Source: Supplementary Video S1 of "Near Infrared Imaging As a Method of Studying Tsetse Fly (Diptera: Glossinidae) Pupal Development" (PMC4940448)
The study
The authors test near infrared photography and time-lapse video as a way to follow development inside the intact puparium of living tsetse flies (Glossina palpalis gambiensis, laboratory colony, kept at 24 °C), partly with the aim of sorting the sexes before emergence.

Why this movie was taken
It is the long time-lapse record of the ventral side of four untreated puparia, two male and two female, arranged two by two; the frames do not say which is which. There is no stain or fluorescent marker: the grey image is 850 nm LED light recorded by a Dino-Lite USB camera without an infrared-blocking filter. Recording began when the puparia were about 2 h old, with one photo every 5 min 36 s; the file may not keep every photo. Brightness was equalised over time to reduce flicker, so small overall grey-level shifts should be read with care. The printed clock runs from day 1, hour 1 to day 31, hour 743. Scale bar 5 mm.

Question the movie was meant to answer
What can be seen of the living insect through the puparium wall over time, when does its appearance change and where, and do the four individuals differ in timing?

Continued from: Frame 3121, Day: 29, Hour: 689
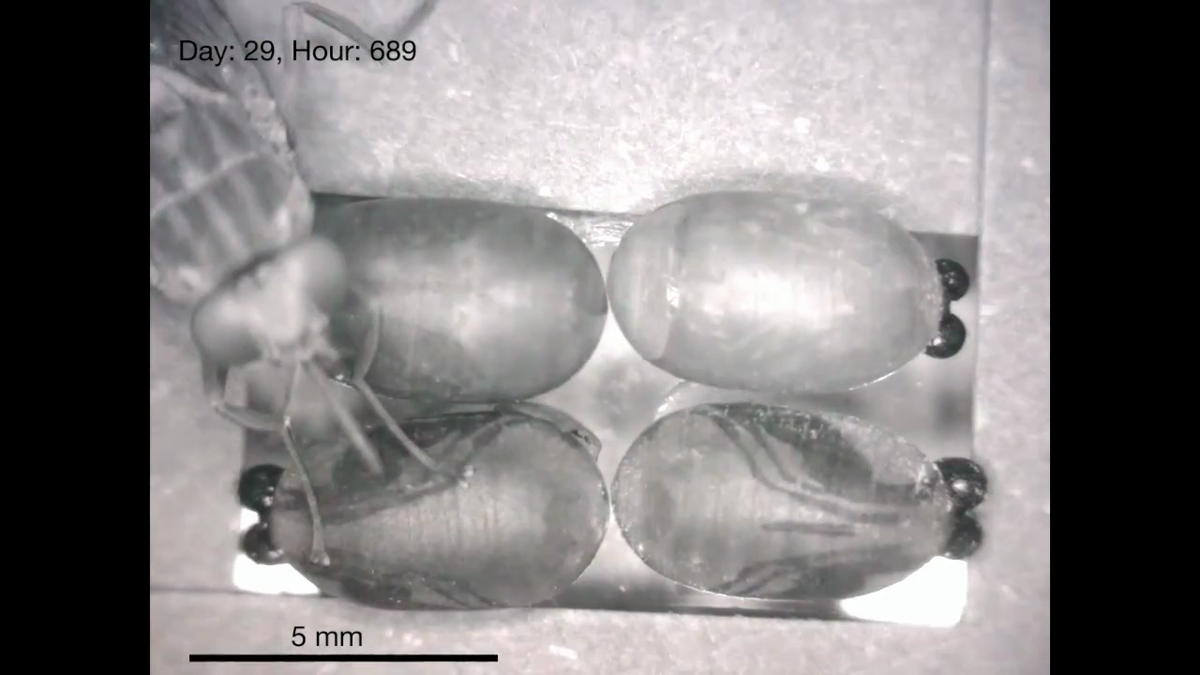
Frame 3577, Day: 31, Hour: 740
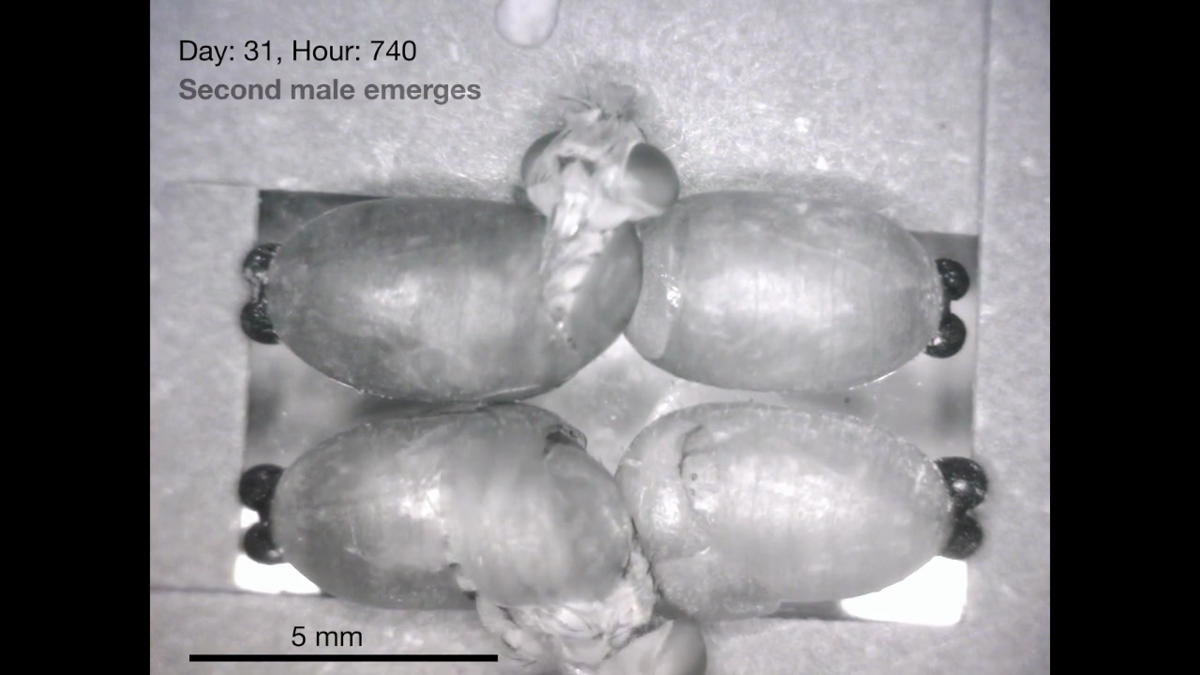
The three remaining insects break out in sex order, but two stall partway. Within hour 693 the second female pushes her head sideways through a split in her case. A pale, rounded swelling ahead of her eyes is probably the ptilinum, the blood-filled sac that forces the cap open in higher flies. It swells and collapses repeatedly to about hour 700 while her head shifts, so she is pumping and struggling. The sac then shrinks, her movement dies away, and by about hour 720 she is still, her face sunken. This suggests exhaustion, lost blood pressure and probably death.

Both males keep sharp wings and legs through hour 702. Their legs fade first, then their wings, by 704, and one male's proboscis last, the females' order again, some 30 to 40 hours after them. The male beside the stalled female breaks out head first at about hour 727 and is still caught at 740, though his head and legs keep moving. The other male's case is intact at 737, cracked across its head end at 738 and empty at 739; the authors label this the second male's emergence.

Emergence thus begins roughly one to one and a half days after detachment in both sexes, supporting a late programme delayed in males. Detachment evidently does not guarantee successful escape.

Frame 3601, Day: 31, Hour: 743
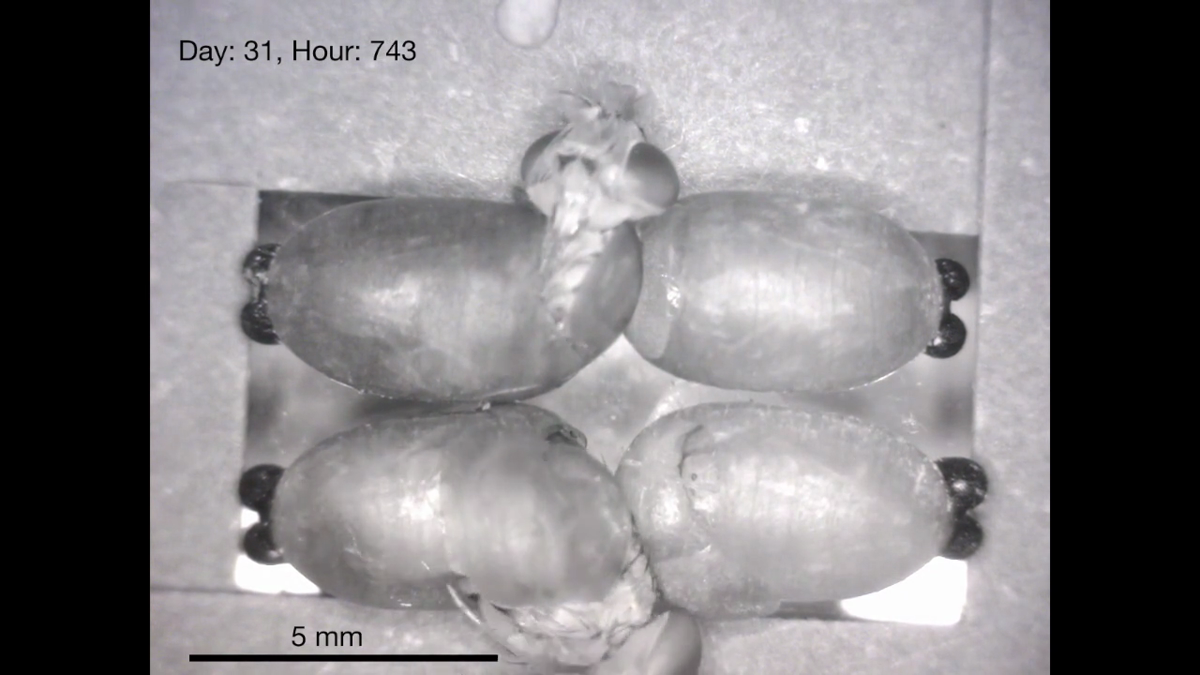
The first male is still working to leave his case, 16 hours after he broke out, while the second female shows no movement of her own. Between hours 740 and 743 his head keeps shifting, and slender structures move beside his trapped body: a dark tip lies outside the case at 742, and a thin, curved, shiny rod at 743. The dark tip is probably one of the legs he has had outside since breaking out; the rod could be a leg or a wing edge. Inside the case, the rear half brightens and its dark midline streak fades between 741 and 742, as if his abdomen has shifted or lost contact with the wall. In other higher flies, waves of abdominal contraction drive blood forward to push the body out.

He is alive and struggling, whereas the second female's fixed, wrinkled head strengthens the case for her death. The second male's case stays open and empty beside him, so the two males differ greatly in how fast they escape. The first is still partly enclosed at the end, so the record does not show whether he succeeds. Timing by sex holds through wing pigmentation, detachment and breakout, in only four animals.

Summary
Each tsetse completes metamorphosis on maternal reserves inside its hardened larval skin. Near infrared passes through this wall, but only structures that absorb or that border gas stand out. Three walls darkened within about six hours. From about hour 77, a faint grey patch grew in the rear half of each body, probably an internal gas bubble. Between hours 107 and 118 the patches vanished and all four bodies abruptly withdrew from the case, probably as that gas moved outside and the pupa formed; head eversion itself was not seen. A quiet phase followed, with appendage sheaths faintly outlined; hours 174 to 522 are missing. Wing pigment was visible from hours 524 to 526 in the females and about 549 in the males, then legs and proboscis became clearer. The wall view then blurred as the adults loosened, from hours 659 to 672 in the females and 702 to 704 in the males. One female escaped at about hour 680. The other broke out at 693, struggled, fell still by about 720 and probably died. One male broke out at 727 and was still partly enclosed at 743; the other escaped between 737 and 739.

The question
The movie answers this partly. Living insects reveal a rear grey patch (hours 77 to 114), body withdrawal at the tail and flanks (107 to 118), rear-flank wing pigment (524 to 579), leg and proboscis contrast, then loosening before emergence (659 to 704). Hours 540 to 545 show the sex difference best: both females have dark wings and neither male has begun. Timing differs by about eight hours at pupal withdrawal, without sorting by sex, but by some 25 to 30 hours at wing darkening, 30 to 40 at detachment and, on average, nearly two days at breakout. Other work on this tsetse likewise finds females melanising one to two days early (PMC10191111). Sex here rests on the authors' labels and only two animals each. The missing two weeks hide when divergence began, and soft or infrared-transparent tissues remain invisible.

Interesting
First, pupal withdrawal ran male, female, male, female, whereas every late step ran females first, with a lag that seems to widen from about one day to two. Sex may therefore alter adult development rather than its start, perhaps through ecdysteroid decline. I am moderately sure of the pattern, unsure of the cause. Continuous imaging of many sexed puparia, with hormone titres, would test it.

Second, the scalloped rear edge faded around wing darkening in both sexes. Moulting-fluid resorption may be coordinated with pigmentation by one signal. The association is fairly clear; the interpretation is tentative. Micro-CT could map gas and fluid, and 20-hydroxyecdysone injection should delay both events if the signal is falling hormone.

Third, the adults loosened about one to one and a half days before breaking out, legs and wings losing contact before the proboscis. This may be regulated drying that frees the adult for escape, yet two of four then stalled partway, while the others got out within about two hours. I am confident of the optical change, less of its cause. Dissection or weighing at staged times, and altered humidity, could test it.

